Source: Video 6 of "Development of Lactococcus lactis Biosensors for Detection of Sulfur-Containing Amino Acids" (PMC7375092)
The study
The authors build Lactococcus lactis strains that report methionine or cysteine. The methionine sensor, WTmet, cannot make methionine and lacks the oligopeptide transport systems Opp and DtpT and the proteinase PrtP, so its growth depends on free methionine in its surroundings.

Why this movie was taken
It is one of a set of co-cultures testing the sensor beside different lactococcal strains. WTmet cells carry constitutive GFP (green: identifies the strain, not a methionine-switched signal). The partner, L. lactis WW4, is proteinase-positive, can use casein, and is unlabelled (dark or grey). Both grow on a thin agarose layer of CDMcasein with casein, glucose and 19 amino acids but no added methionine, at 30 °C. Single panel, overlay of bright-field and GFP fluorescence. Scale bar 15 µm. 142 frames; the frame interval is not stated and no clock is printed.

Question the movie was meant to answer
Do the green sensor cells grow when they share this medium with WW4, and how does each population change over time?

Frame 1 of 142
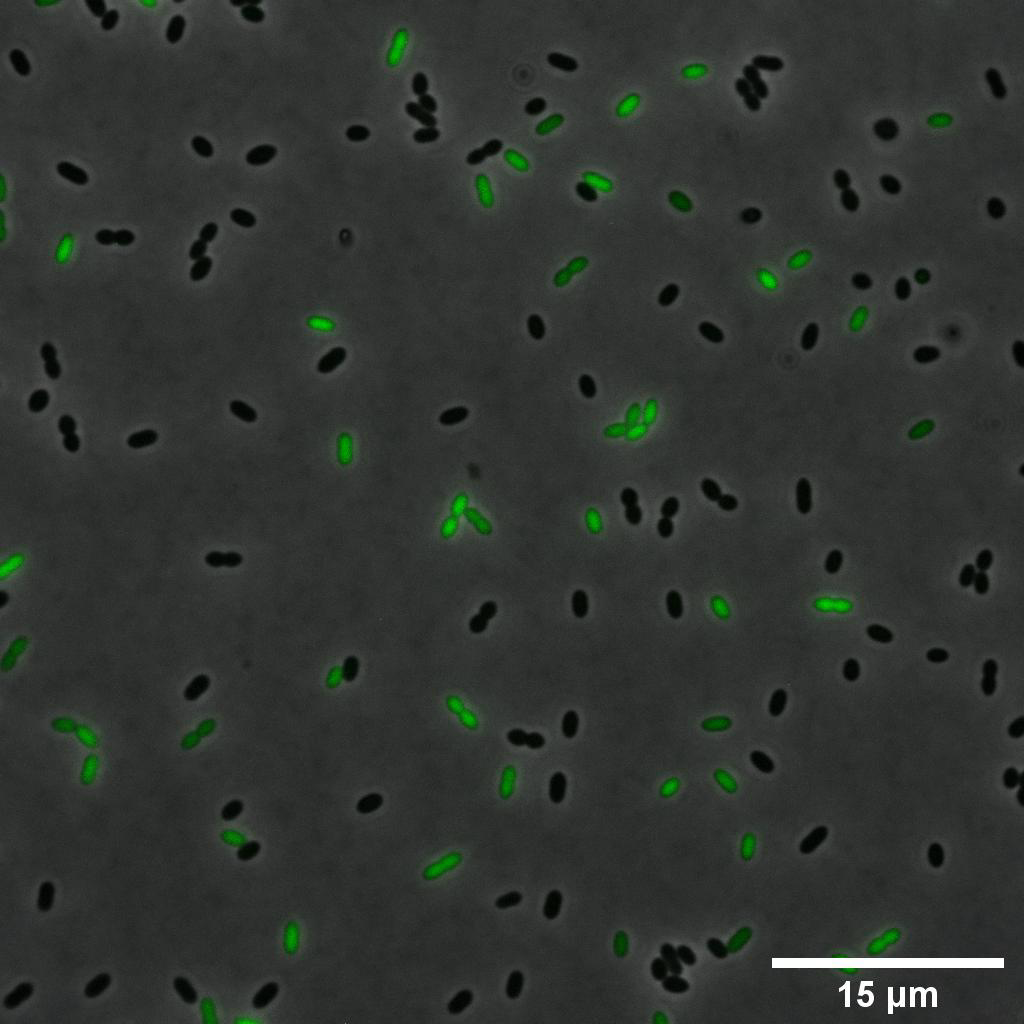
Two strains of Lactococcus lactis share a thin agarose layer whose main missing nutrient is free methionine. WW4, the unlabelled partner, carries the cell-wall proteinase PrtP, which in lactococci cuts casein into oligopeptides; these are normally imported through Opp and broken down by intracellular peptidases into amino acids. WTmet can do none of this: it cannot make methionine, cut casein or take up peptides through Opp or DtpT, so it can elongate and divide only on free methionine, from carry-over, internal reserves or leakage by its neighbours. The experiment asks whether WW4, while feeding on casein, releases enough methionine to support WTmet. Because GFP is constitutive, it tells us who is WTmet; the readout of methionine is growth itself.

At the start, both strains are sparsely seeded as single ovoid cells, pairs and a few small clusters, with WW4 somewhat more numerous. Constricted pairs in both populations show cells caught in or just after division, probably a legacy of the preculture, since one frame cannot show current growth. GFP brightness varies between WTmet cells, likely reflecting differences in expression or protein content rather than methionine supply. Most cells still have open space around them, so crowding should not yet limit either strain.

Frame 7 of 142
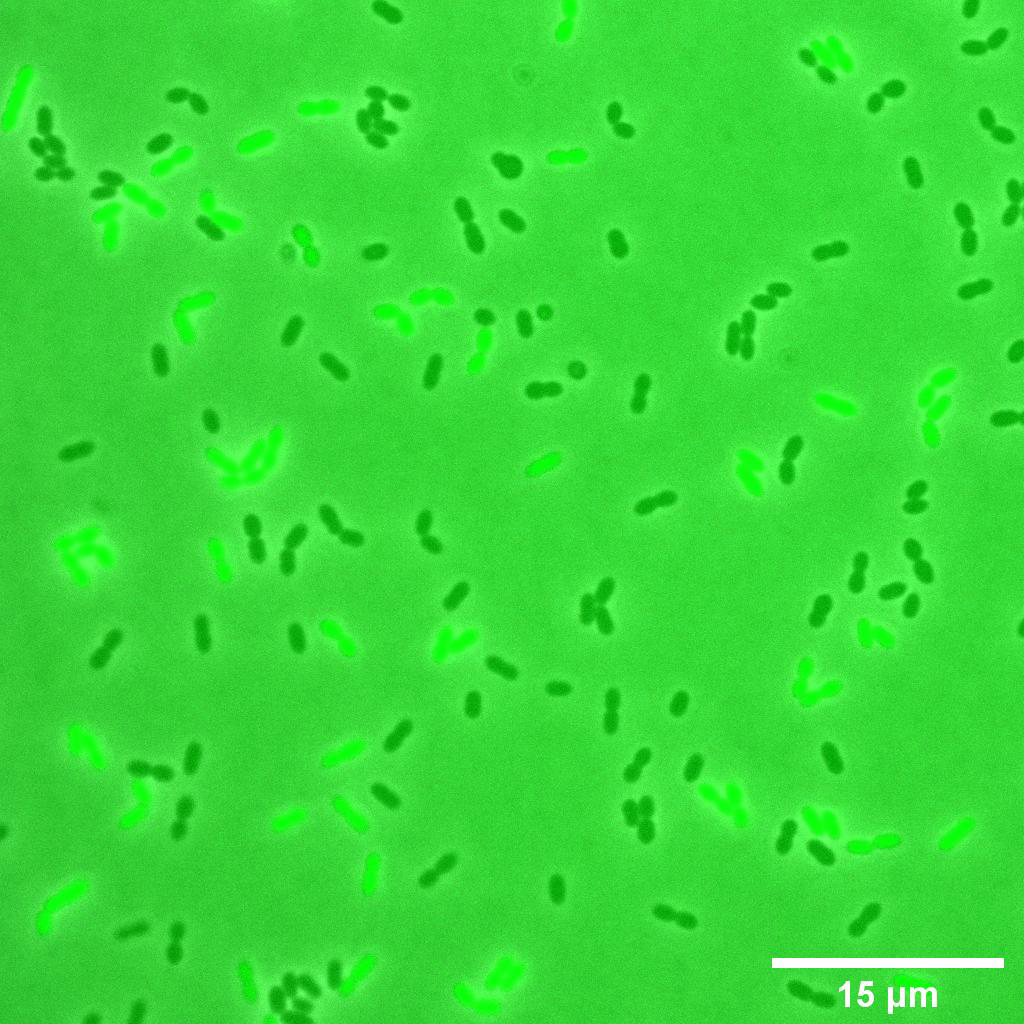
WTmet is already growing, and faster than its partner. Single WTmet cells have lengthened and pinched at midcell into pairs, pairs have hinged into V shapes as the daughters separate while still joined at a pole, and the groups of three and four have each gained cells. Most WW4 cells have only elongated slightly, with a few new constrictions or divisions, such as one long cell that is now an angled pair.

WTmet must therefore have had usable methionine from the start. Carry-over or internal reserves could support this first round, and early release by WW4 is possible, but isolated WTmet cells also grow, so nothing yet ties growth to closeness to WW4. WW4's slower start may be a lag while it adapts to casein.

The sudden rise in GFP signal spans the empty agarose and WW4 alike, so it reflects exposure or display scaling, not induction, and exaggerates WTmet cell width.

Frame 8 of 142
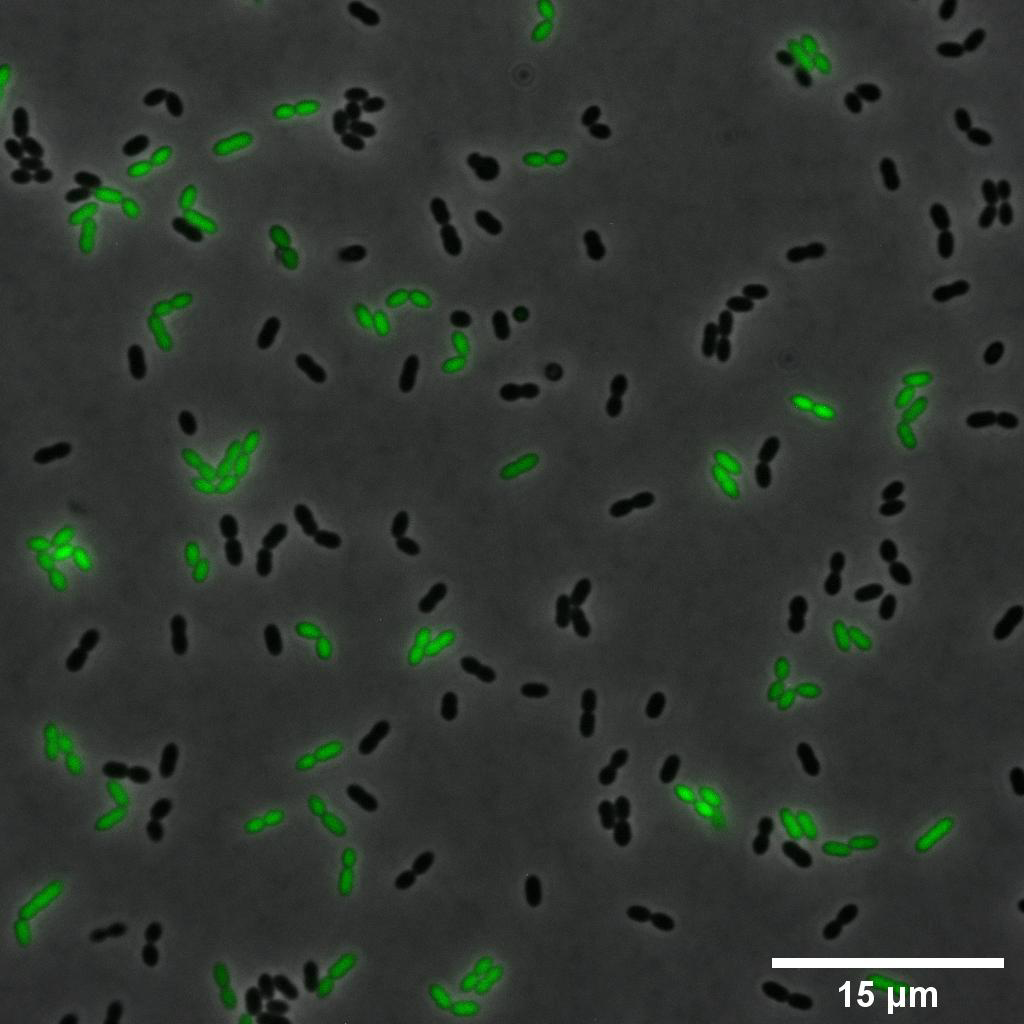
WTmet is mainly converting the length it has already gained into new cells. Several rods that were single or barely pinched are now clearly constricted pairs. Other sister cells have swung apart about their shared pole, one straight pair bending and another V closing until its cells lie side by side. Probably FtsZ-guided septal wall synthesis closes the midcell, then hydrolases split the septum unevenly, leaving a hinge. Some constrictions were probably hidden by the previous frame's glare, but the changed cell angles are real. A few WTmet cells remain undivided rods, so division is not synchronized.

WW4 hardly changes beyond slight elongation and deeper pinching, so WTmet keeps its early lead. Completing divisions already under way needs little new methionine, so this step does not show whether WW4 is feeding it.

GFP signal has fallen back over cells and agarose together, confirming that the earlier jump was an imaging effect; the differences in brightness between WTmet cells persist.

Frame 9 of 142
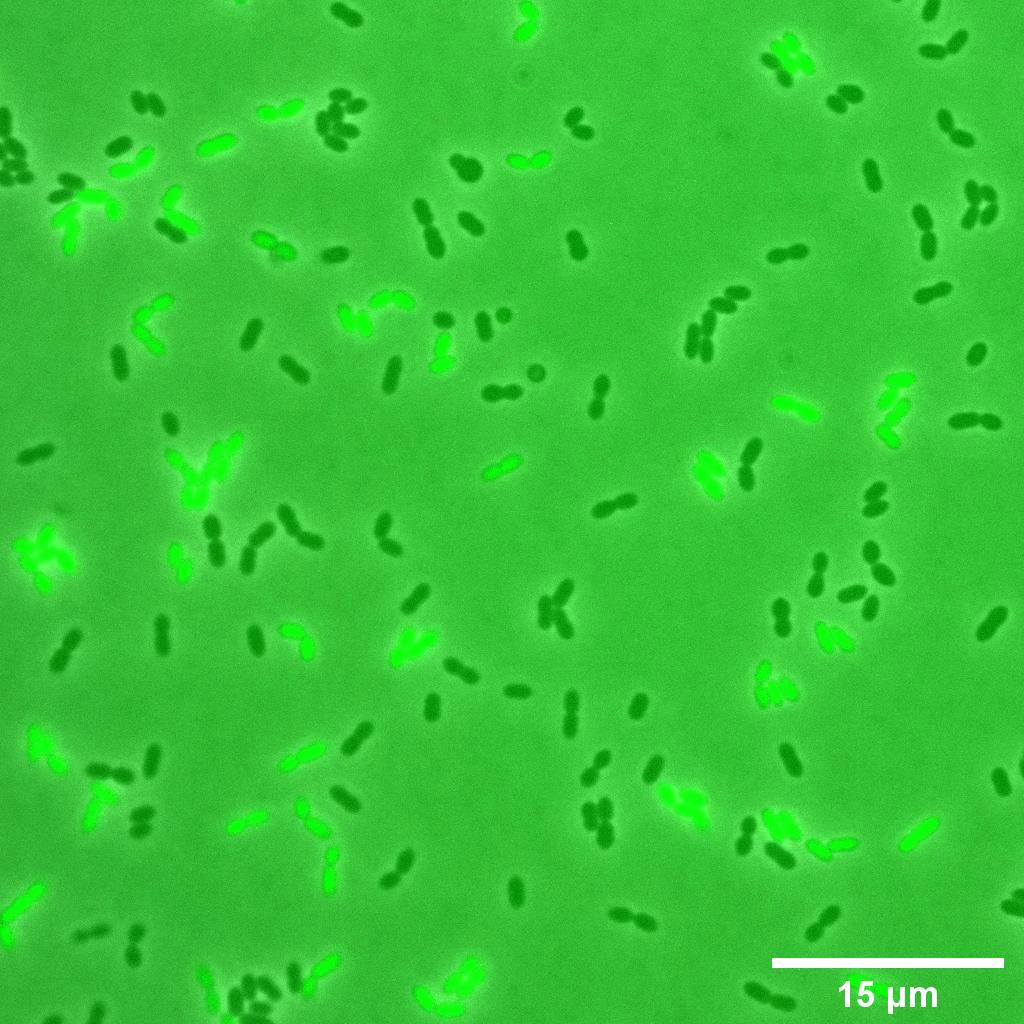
Both strains are now mostly separating cells they have already made, with little new length added. Among WW4, two bent pairs have folded about their shared pole until the sisters lie side by side, so the partner is also completing divisions, although most of its cells look unchanged.

WTmet does the same: sisters at the base of the largest group and in a four-cell group have swung alongside each other, and one isolated rod has pinched at midcell. In *L. lactis*, the hydrolase AcmA helps separate daughters. Uneven cutting of the septal wall probably leaves a hinge, and relaxing wall tension or contact with the agarose could then turn the cells. Other pairs stay straight or bent, so separation timing varies from cell to cell.

Folding adds no biomass, so it says nothing new about methionine supply. GFP signal again rises over agarose and WW4 alike, the same imaging effect as before, so WTmet outlines look swollen without real widening.

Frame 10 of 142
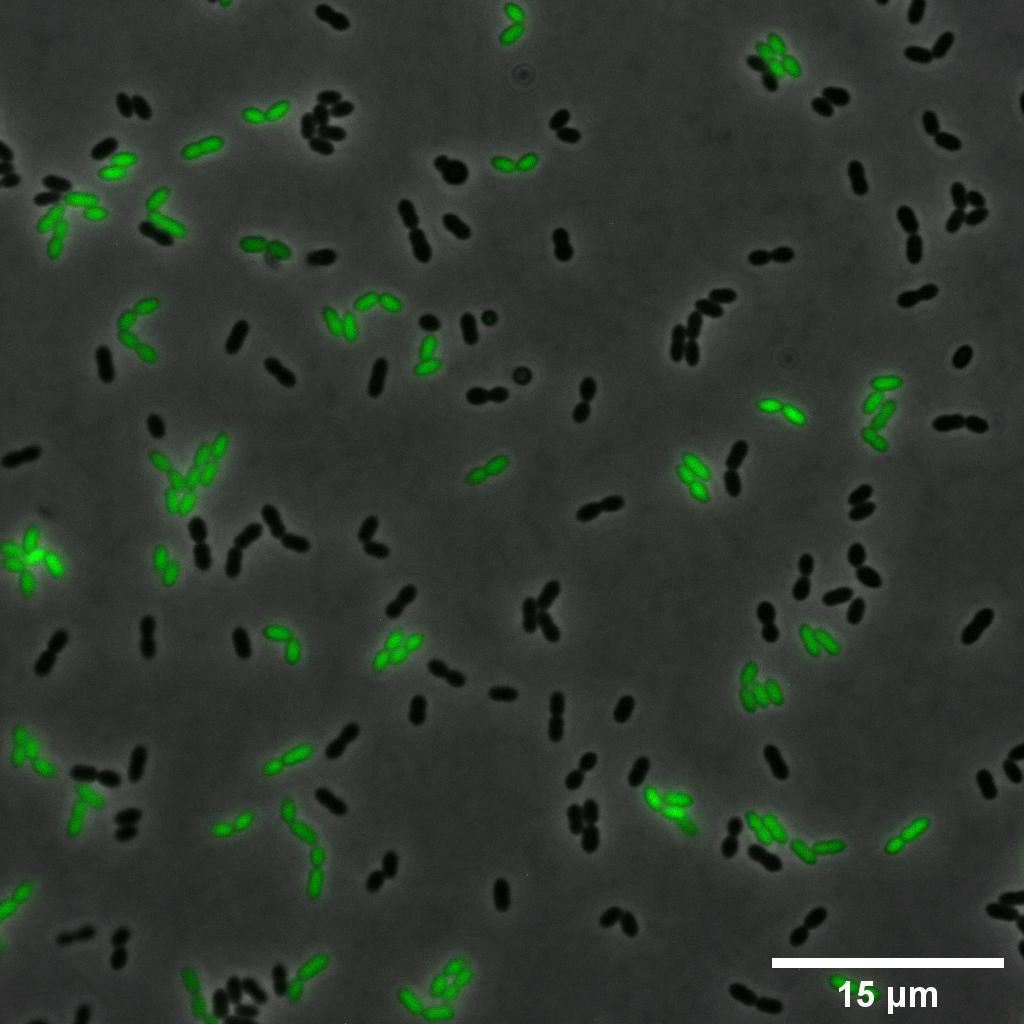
Separation of sister cells continues in both strains, while growth goes on beneath it too gradually to catch the eye. One WTmet pair, bent in the previous frame, has folded until its sisters lie side by side next to a WW4 cell. At the end of a nearby WTmet group, another daughter has swung back along its sister. A shallow-bent WW4 pair has closed into a sharp V, while most other pairs keep their angles. These jumps against a largely static background suggest that the remaining septal wall holds a pair until enough is cut, then gives way quickly, probably releasing stored wall tension.

The same WTmet lineages now cover about a tenth more area than two frames earlier, against about a twentieth more for WW4. WTmet is therefore still making new cell material and not only dividing what it had, and it keeps its lead.

WTmet rods that looked smooth under the glare now show a midcell pinch, which the glare may have hidden, so I would not count these as new septa. Several WW4 cells remain short, unfolded rods, consistent with its slower start. Nothing here yet tests methionine transfer; that needs sustained WTmet growth beyond what carry-over could support.

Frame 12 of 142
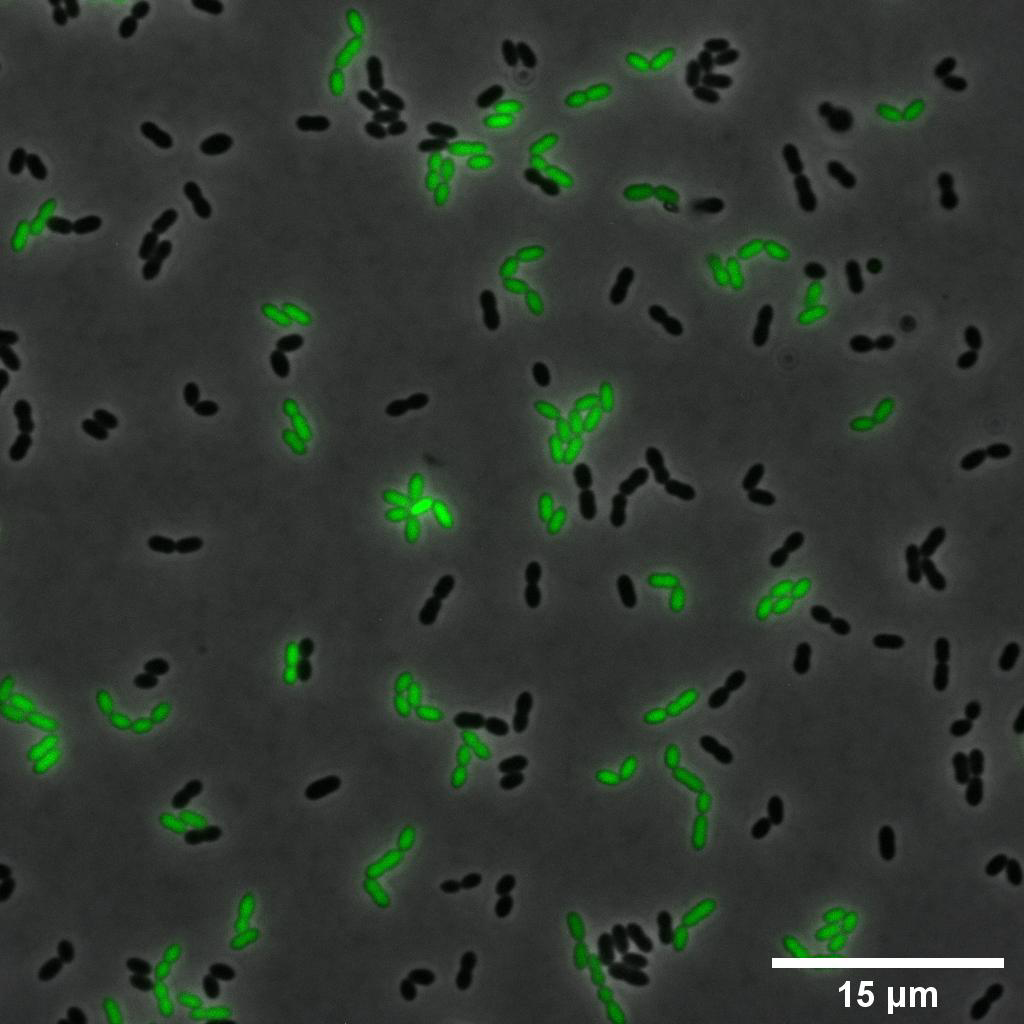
Retained cells show WTmet still mostly separating daughters. A nearly straight pair has opened into a shallow V beside a bent four-cell chain. In the group touching a WW4 pair near the upper edge, another daughter has come to lie alongside its sister, and an open C-shaped chain has kinked at its last junction. Septum cutting probably continues from divisions already begun, with little visible new length. Matched WW4 cells, such as the long pairs and the sharp V, hardly change, so WTmet keeps its lead.

The field moved by roughly 25 µm, so the arriving and departing groups are neither growth nor loss, and total counts cannot be compared. The newly visible area is still useful: WTmet again forms three- and four-cell chains and clusters, some well away from WW4, while WW4 is mostly single rods and pairs. Early WTmet division is therefore not peculiar to one patch, which favours carry-over or shared traces of methionine over contact-dependent feeding, though diffusible release by WW4 remains possible.

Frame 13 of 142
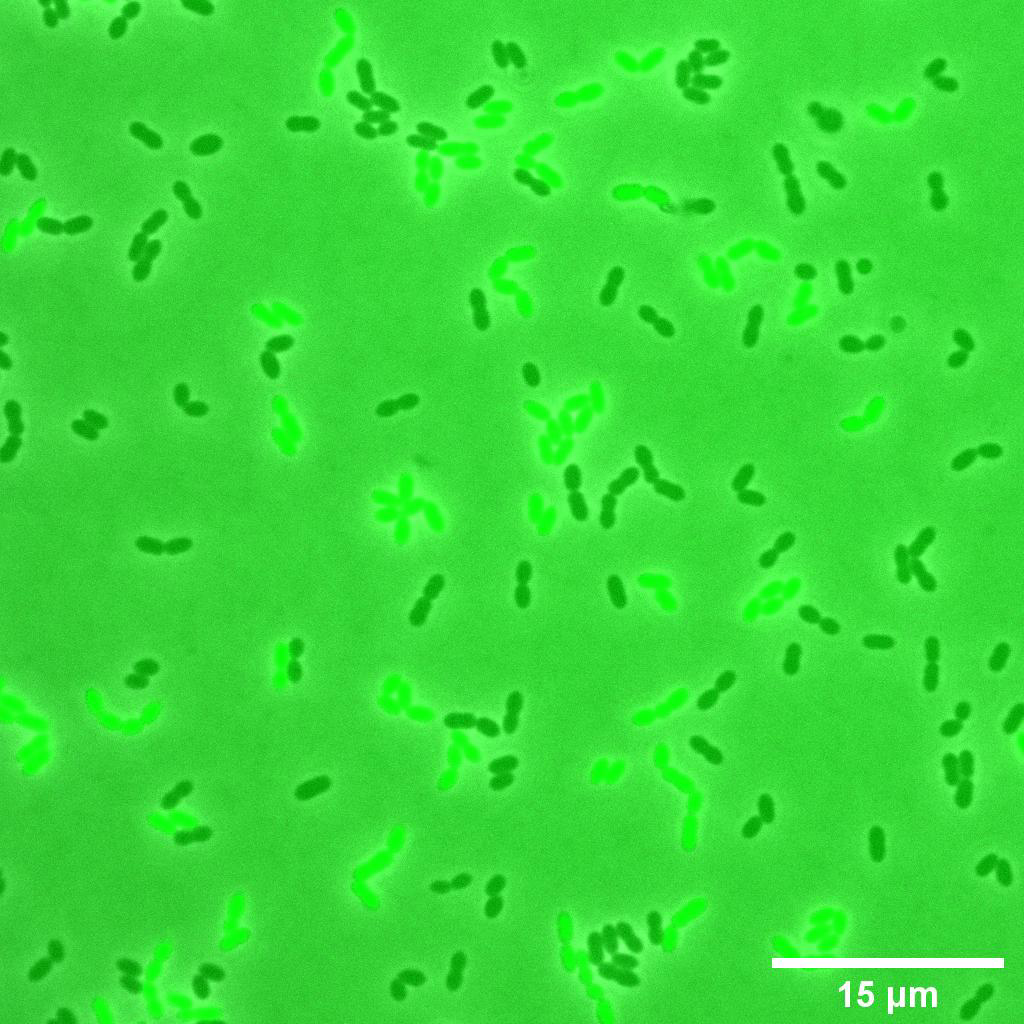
WTmet continues to separate daughters one pair at a time, and any new length is too small to see in one step. The clearest event is an isolated, openly bent WTmet pair in the lower half of the field, which has folded until its sisters lie nearly side by side. A right-angled pair above it may also have swung slightly, but glare blurs its junction. Most other WTmet chains, including the C-shaped and branched groups, keep their angles. Such an abrupt fold among still neighbours fits the idea that remaining septal wall holds sisters until it yields; the cutting itself is not visible.

This is not a pause in growth. Over the frames just before, the WTmet lineages gained roughly 3–5% in area per frame, about twice the rate of WW4, and nothing here suggests that has stopped. WW4 pairs and V shapes are essentially unchanged, and its single rods remain undivided, so WTmet keeps its lead. One fold redistributes existing cells and says nothing new about methionine. GFP signal again rises across agarose and WW4 alike, an imaging effect that masks the brightness differences between WTmet cells.

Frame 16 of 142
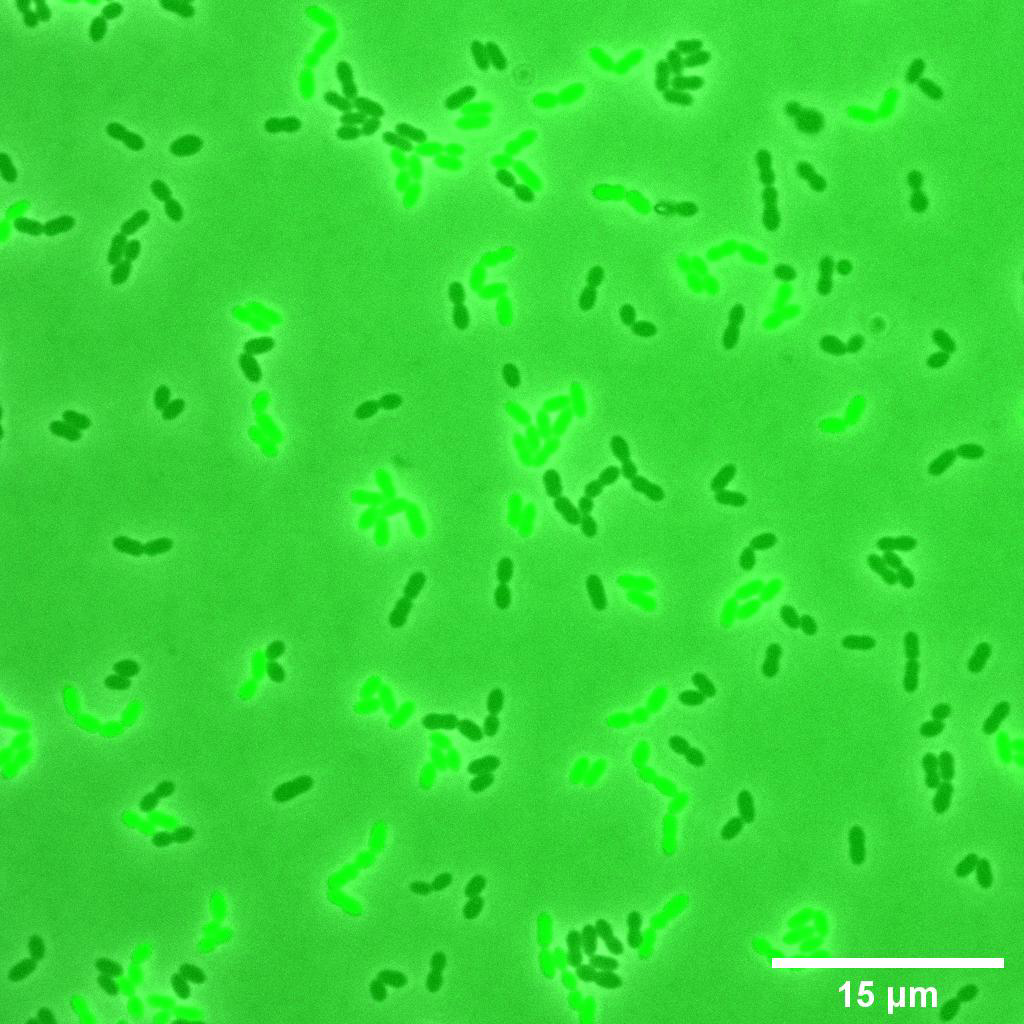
WW4 has joined the wave of daughter separation, so its slow start now looks more like a delay than an inability to grow. Below and right of centre, one nearly straight WW4 pair bends to about a right angle and then closes into a sharp V; another pair above it bends once and holds. A WW4 group near the right edge collapses from an open, branched shape into a compact cluster. A long WW4 pair higher up now shows midcell pinches in its cells, suggesting that next-round septa are forming. Such growth fits probable use of casein peptides, though reserves could still contribute.

WTmet keeps pace: a bent pair folds until its sisters lie side by side, and a daughter swings off the end of a small ring-like group. Pairs again move in one or two quick steps, as expected if the last septal wall yields abruptly. Active WW4 could soon release methionine, but these rearrangements do not show that WTmet is using it.

